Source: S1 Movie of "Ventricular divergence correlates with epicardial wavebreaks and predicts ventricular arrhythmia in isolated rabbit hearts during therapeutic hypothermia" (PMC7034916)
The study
The authors optically map isolated, Langendorff-perfused New Zealand white rabbit hearts cooled to 30°C (therapeutic hypothermia). They burst-pace the ventricles and compare beat-to-beat variation of a pseudo-ECG with epicardial activation, before and after the gap junction modifier rotigaptide.

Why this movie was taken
It is an example of the pacing test at a 200 ms cycle length during hypothermia, without rotigaptide; pacing is normally from the right ventricular outflow tract. Hearts are stained with the voltage dye di-4-ANEPPS, and cytochalasin-D limits contraction. The screen appears to show a phase map: colour gives each pixel's position in the action potential cycle (bar about -3 to 3, presumably radians); light blue corresponds to the upstroke. A site where all phases meet is a phase singularity, used as a marker of wavebreak. Two cameras record the anterior and posterior surfaces, 30 x 30 mm each; the picture may be both side by side, but this is not labelled. The slider counts 1,000 camera frames, 3.85 ms each (3.85 s total). The last movie frame is black with the slider at 1.

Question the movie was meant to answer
How do activation waves travel over the epicardium during and after burst pacing, and does their pattern change?

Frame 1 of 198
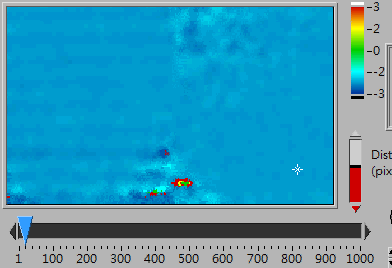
The ventricular wall is a sheet of myocytes coupled end to end by gap junctions, mostly connexin43. Sodium current fires each cell's upstroke, current through the junctions brings its neighbours to threshold, and the refractory period behind the front normally stops the wave from turning back. In other cardiac work, cooling slows channel kinetics and conduction and prolongs repolarization, often unevenly. Pacing every 200 ms then makes each wave meet tissue that may not have fully recovered, so conduction can alternate, block or break into reentry. This run tests that stress without rotigaptide's help to coupling.

At the slider's position, roughly 20 camera frames or 80 ms in, the epicardium is electrically quiet: nearly the whole mapped surface shares one phase, about −2.5, and no front separates excited from recovering tissue. Most myocytes are probably at rest between beats, waiting for the next wave. The fine mottling over part of the surface is a small phase scatter, too slight to indicate propagation. Several phases crowd into tiny spots near the lower middle, but these are probably weak signal at the heart's edge or where two camera views may meet; a single frame cannot show rotation, so I would not call them wavebreak.

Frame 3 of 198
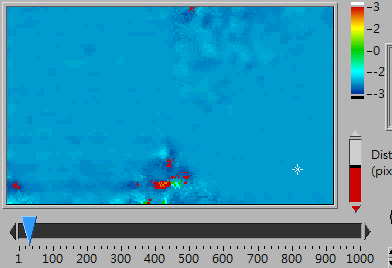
The ventricles are still in the pause between beats. Over roughly 40 ms of slider time, nearly all the epicardium holds the same phase, about −2.5, and no front enters. Healthy ventricle typically conducts at around half a metre per second, so even a cold-slowed wave should have covered a good part of a 30 mm view in that time. The myocytes are probably sitting at resting potential, held there by inward-rectifier potassium current, with sodium channels recovering and ready to fire.

The out-of-phase spots near the lower middle change shape and position from moment to moment without tracing a path, circling a fixed centre or recruiting their neighbours. That supports the earlier reading of weak signal. Many of them sit in tissue near −3, where slight noise can flip the calculated phase to +3, because these are neighbouring points on the same cycle. They give no evidence of wavebreak.

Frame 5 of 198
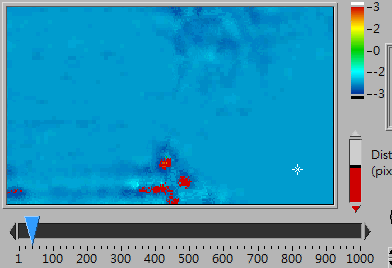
The ventricles stay electrically quiet for another 40 ms or so of slider time, with nearly all the epicardium still near −2.5 and no front entering. The surface has now been uniform for about 80 ms, which suggests that the 200 ms burst has not yet begun. In rabbit ventricle at about 30°C, action potentials typically last well over 100 ms, so at that pacing rate the myocytes should have little time at rest between beats. This is probably a longer pause before pacing, which would leave sodium channels well recovered for the first stimulus.

The out-of-phase spots near the lower middle still recruit no neighbours. One patch goes from near the resting phase, through about −2 to 0, to about +3 within some 40 ms, too fast for cooled myocytes to fire and repolarize. This strengthens the weak-signal reading, and I still see no wavebreak.

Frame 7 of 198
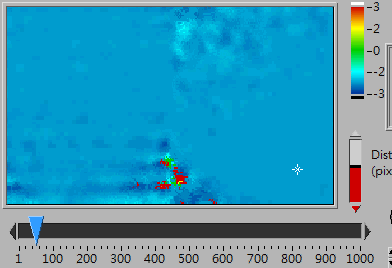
The ventricles remain at rest for roughly another 40 ms, with nearly all myocytes still near −2.5 and no front crossing the epicardium. The quiet spell now exceeds 110 ms. If 200 ms pacing were already capturing, under 90 ms of each cycle would remain for conduction, the action potential and recovery, too little for rabbit myocytes at 30°C. This strengthens the view that the burst has not yet captured the ventricle.

A small patch near the upper edge, just past the midline, shifts toward −2, the light-blue range assigned to the upstroke. Its neighbours do not follow, and this region has been flickering by similar amounts, so I would not call it activation. The mottling stops abruptly at the midline, as expected if two camera views with different signal quality meet there. The out-of-phase spots lower down rearrange again without recruiting tissue or completing a rotation, so wavebreak still has no support.

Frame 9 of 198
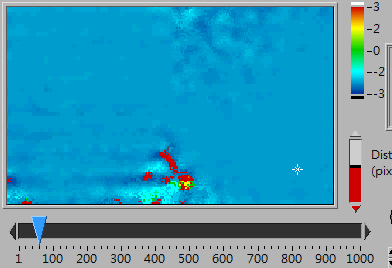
The ventricles are still at rest: across another 40 ms or so, most of the epicardium stays near −2.5 and no front crosses it. The quiet spell is now about 150 ms, leaving only some 50 ms of a 200 ms cycle for spread, action potential and recovery, so captured pacing is now very unlikely.

The upper patch that had drifted toward −2 swings back beyond −3 within about 20 ms, then returns, which no myocyte action potential could do; that confirms noise around rest.

Along the lower edge, a wider area shifts into the upstroke range, with a few points near 0. This could be the earliest sign of activation entering from below, but neighbouring points sit at +3 and the bulk of the tissue does not follow, so weak signal remains likelier. A real wave should recruit the adjacent resting, excitable myocytes within tens of milliseconds. The out-of-phase spots regroup without rotating, so there is still no wavebreak.

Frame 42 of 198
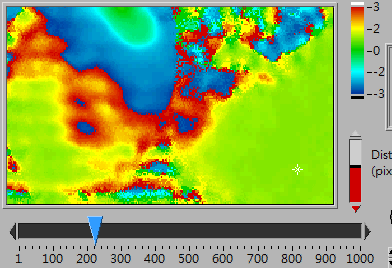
The heart beats once from what is probably its atrium before the ventricles settle into a driven rhythm. About 0.36 s in, the upper far half fires first. Activation crosses it in some 30 ms, then halts at a curved border although the tissue below is fully rested. This fits atrium above the atrioventricular groove, which normally passes excitation only through the AV node. The ventricles follow about 70 ms later; in rabbit hearts at 31°C the PR interval averaged 98 ms (PMC7584464). Their first wave appears at the near half's upper edge, then at the outer edges, and covers both halves in about 70 ms, so it probably came through Purkinje fibres, perhaps fused with the first stimulus.

The next two waves start at the same upper site, about 220 and 200 ms apart. This suggests the 200 ms burst, and outflow-tract pacing if this half is the anterior view. The first of them needs about 120 ms to reach the far outer edge, probably because it travels cell to cell.

The newest upstroke begins while the far half is still in its action potential and scattered near-half islands have recovered early. It could meet refractory tissue, though no block is visible yet. The mixed phases of the upper far half lie in the presumed atrium, so I would not call them wavebreak.

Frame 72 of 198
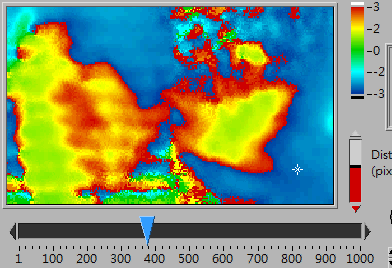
The ventricles still receive waves from the upper site every 200–210 ms, but the far half no longer follows by the direct route. The outer far edge fired about 120 ms after the origin two cycles before the first block; that lag has since grown to about 180–190 ms. The first wave of this interval trailed just behind the repolarizing tail and excited the outer strip late. The next wave reached that strip near 1.15 s, found it still in its action potential and stopped. All phases meet at the ends of the stalled edge, the first credible wavebreak, but the front dies within about 40 ms without reentering.

The strip recovers and, near 1.24 s, fires from its outer edge. This second front moves inward and halts beside the pocket that the blocked wave had excited last, probably because its sodium channels had not recovered. Its edge stays put for roughly 40–60 ms while the pocket returns to rest. Activation then passes beneath the line's lower end, merges with the next paced wave and fills the pocket from the midline side.

The late-activated pocket now repolarizes last in the far half, while upstrokes appear at the far outer edge and the opposite upper corner, so block could recur. The second front's source is hidden: the paced wave wrapping round the heart, or another focus.

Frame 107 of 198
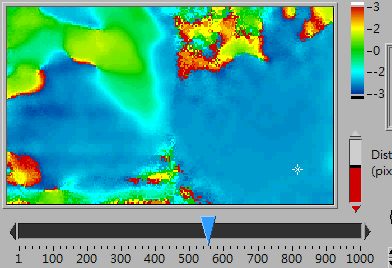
The ventricles no longer follow a steady 200 ms rhythm, and the near half has split into regions that fire at different rates. From about 1.63 s, its lower wall recovers first and fires as an isolated island, just before the wave from the upper site. That wave descends, stops against the island and flows round its outer side. Once the island recovers, it fires again from the border where the upper wave stopped. It keeps a cycle of 120–130 ms, while intervals at the upper site shorten from about 185 to 140 ms. The island's first beat may be reentry from neighbours toward the midline still in their action potentials, or a deeper source; no stimulus marker settles which.

Phases converge at the ends of the blocked border from about 1.6 s and then on the upper outer wall for some 300 ms. This is credible wavebreak with repeated re-excitation, though I cannot trace a full rotation. The newest upper island spreads toward the midline but stops along its lower, outer border, probably because myocytes there have only just recovered.

The far half's lower wall is at rest; its outer edge has been firing only every 200–240 ms. The upper far region, which looked like atrium at the first beat, fired smoothly near 2.0 s and is still recovering, so its lateness need not mean late ventricular repolarization.

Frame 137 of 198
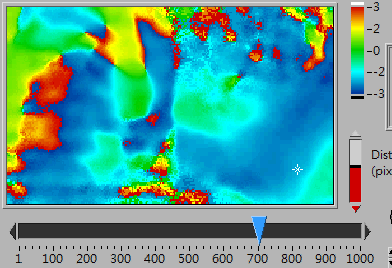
The ventricles briefly regain order and then return to fast, broken activation that looks more like reentry than captured 200 ms pacing. Near 2.2 s, a small patch of the upper near half curls on itself for under 100 ms and dies as its surroundings recover. A broader wave then takes almost the whole near half into its action potential by about 2.35 s, with hardly any meeting point of phases left there, while the far half still shows block beside a recovering pocket.

On the following beats the near half breaks up again. A front enters from the midline side, crosses the centre and reaches the outer edge about 90 ms later. Myocytes above had just recovered, and they fire next. By then the centre is repolarizing, and a new front comes down from the upper inner wall into its recovered side. Phases keep meeting along the border between upper and central tissue for over 300 ms, which probably marks a line of functional block. The upper inner wall fires before the outer arm arrives, so I cannot trace one closed circuit.

The near centre now cycles at about 140–165 ms, but the far outer edge stays near 200 ms. The far half is excited from both that edge and the midline side. Small islands there return to resting phase very early, probably after abbreviated responses in partly recovered myocytes.

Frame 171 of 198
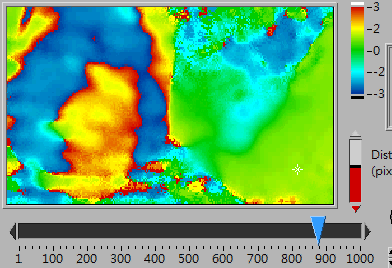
The ventricles still sustain rapid, broken activation about 670 ms on, and the near half now shows the clearest reentry so far. Its wave excites the centre, then the outer edge, turns over the upper wall, comes down the midline side and returns to the centre in about 120 ms. Phases converge near the turning point, which drifts. This supplies the near-complete circuit I could not trace before, though a separate front from the lower midline side joins the returning arm.

On its next pass the front slows and stalls for about 40 ms short of the outer edge. Those myocytes had only just left their action potentials, so the head probably met its own refractory tail. The centre then repolarizes, leaving a small active remnant on its outer side and a strip below, beside tissue that may now be excitable.

In the far half, a central island fires and recovers within 60–80 ms without recruiting its outer neighbours, probably an abbreviated response. Broader fronts from the outer edge and midline side then merge there.

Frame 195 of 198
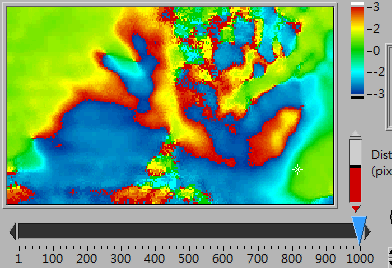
The ventricles come close to order and then fall back into reentry before the recording ends. Near 3.5 s, almost the whole near half shares resting phase for some 40–60 ms while the far half is active. It then fires within about 60 ms from its upper inner, outer and lower sides together, leaving almost no wavebreak. The upper inner wall, however, recovers first, and reentry restarts there.

A narrow front descends through that upper wall and joins activation rising from the lower edge. Together they excite the centre, climb both sides of the recovered corridor and re-enter it from above about 140 ms later. Phases converge at both ends of the corridor with opposite turning sense for over 100 ms, supporting paired wavebreaks and figure-of-eight reentry. The separate lower front means that hidden tissue also contributes.

In the far half, a wave from below stops beside the outer strip, which has just returned to resting phase; probably too few sodium channels there had recovered. The strip stays quiet for about 60 ms, then fires from its outer edge back toward the recovering centre. Such recovery differences plausibly keep the waves alive. The upper far region fires smoothly near 3.6 s, as it did near 2.0 s, then turns patchy. It may be atrium, so its mixed phases are not evidence of ventricular wavebreak.

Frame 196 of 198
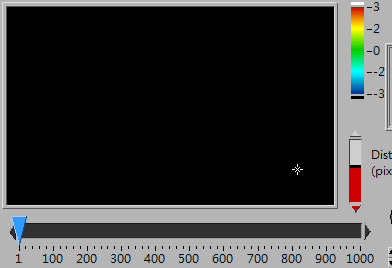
The ventricles give no reading here: the map is blank and the slider has returned to 1, so the recording has ended or reset. The blank says nothing about whether the myocytes stopped firing. When last seen, they were far from common rest. The near half's upper and outer wall was still in its action potential beside a centre at resting phase, while the far half's outer edge was firing next to tissue that was finishing repolarization. Excitable myocytes therefore still lay beside active ones, so the arrhythmia probably outlasted the recording, though whether it later stopped on its own is unknown.

Over the 3.85 s, the epicardium went from rest to fairly orderly paced waves, then to local block, wavebreak and reentry. Uneven recovery in cooled tissue plausibly explains this. With no pacing marker or comparison run, the movie cannot show when the burst ended, or how much was due to poor gap-junction coupling.

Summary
Ventricular myocytes pass each sodium-driven upstroke through gap junctions, and refractoriness behind the wave normally prevents return. The epicardium rested until about 0.36 s, when the upper far half, probably atrium, fired and stopped at a sharp border. The ventricles followed about 70 ms later and were fully activated within about 70 ms. From about 0.65 s, waves started at the upper near-half edge 200–210 ms apart, consistent with the 200 ms burst; the first took about 120 ms to reach the far outer edge. That lag grew to 180–190 ms. Near 1.15 s a wave blocked beside tissue still in its action potential, giving the first credible wavebreak, and near 1.28 s a second front from the far outer edge blocked too. From about 1.63 s, the lower near half fired every 120–130 ms and waves kept breaking. A partly organized spell near 2.3 s gave way to disorganized activity by 2.7 s. A near-complete circuit of about 120 ms appeared near 3.2–3.3 s, and after another orderly near-half beat near 3.6 s, two loops sharing a corridor formed by 3.8 s. The map ended without common rest. Cold-slowed conduction and uneven recovery plausibly explain this; a cooling effect is not measured here.

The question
The movie answers it partly. The pattern clearly changes: a beat apparently led by the atrium (frames 16–23), waves from one upper site (frames 31–42), block in the far half (frames 57–67), rapid islands with wavebreak (frames 81–107), disorganized activation (frame 137), near-complete reentry (frames 162–171) and probable figure-of-eight reentry (frame 195). Two organized spells interrupt it. The early frames give a resting baseline. "During" and "after" cannot be separated, because no stimulus marker shows when the burst ended; firing faster than 200 ms suggests reentry or a focus but does not date the last stimulus. Some fronts come from hidden tissue. Mixed phases in the upper far half should not be counted as ventricular wavebreak if that region is atrium. One run without a warm or rotigaptide comparison cannot assign the cause to cooling or coupling.

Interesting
1. The far outer edge fired about 40, 120, 180, 190 and 195 ms after the upper near site on the first five ventricular beats, while later beats at that site stayed 200–210 ms apart. The first step probably marks a change from Purkinje-conducted to paced spread; the next fits slowing in incompletely recovered myocytes, and later values may include a detour round block. Confidence is moderate. Stimulus times and mapping of the hidden surfaces would test this.

2. Far-half tissue that was activated late recovered late and twice became the site of block: first the outer strip, then the pocket left by the blocked wave. Late activation may itself carry refractoriness into the next beat. Confidence is moderate for these blocks, low as a general rule. Mapping recovery time against block sites, then shifting the pacing site, would show whether block follows activation order or fixed tissue properties.

3. Small far-half islands fired and recovered within 60–80 ms without recruiting outer neighbours. They may be abbreviated responses in partly recovered myocytes, or electrotonic signals from deeper waves. Confidence is low because phase hides amplitude. Raw voltage traces, microelectrodes and transmural recordings could distinguish these.

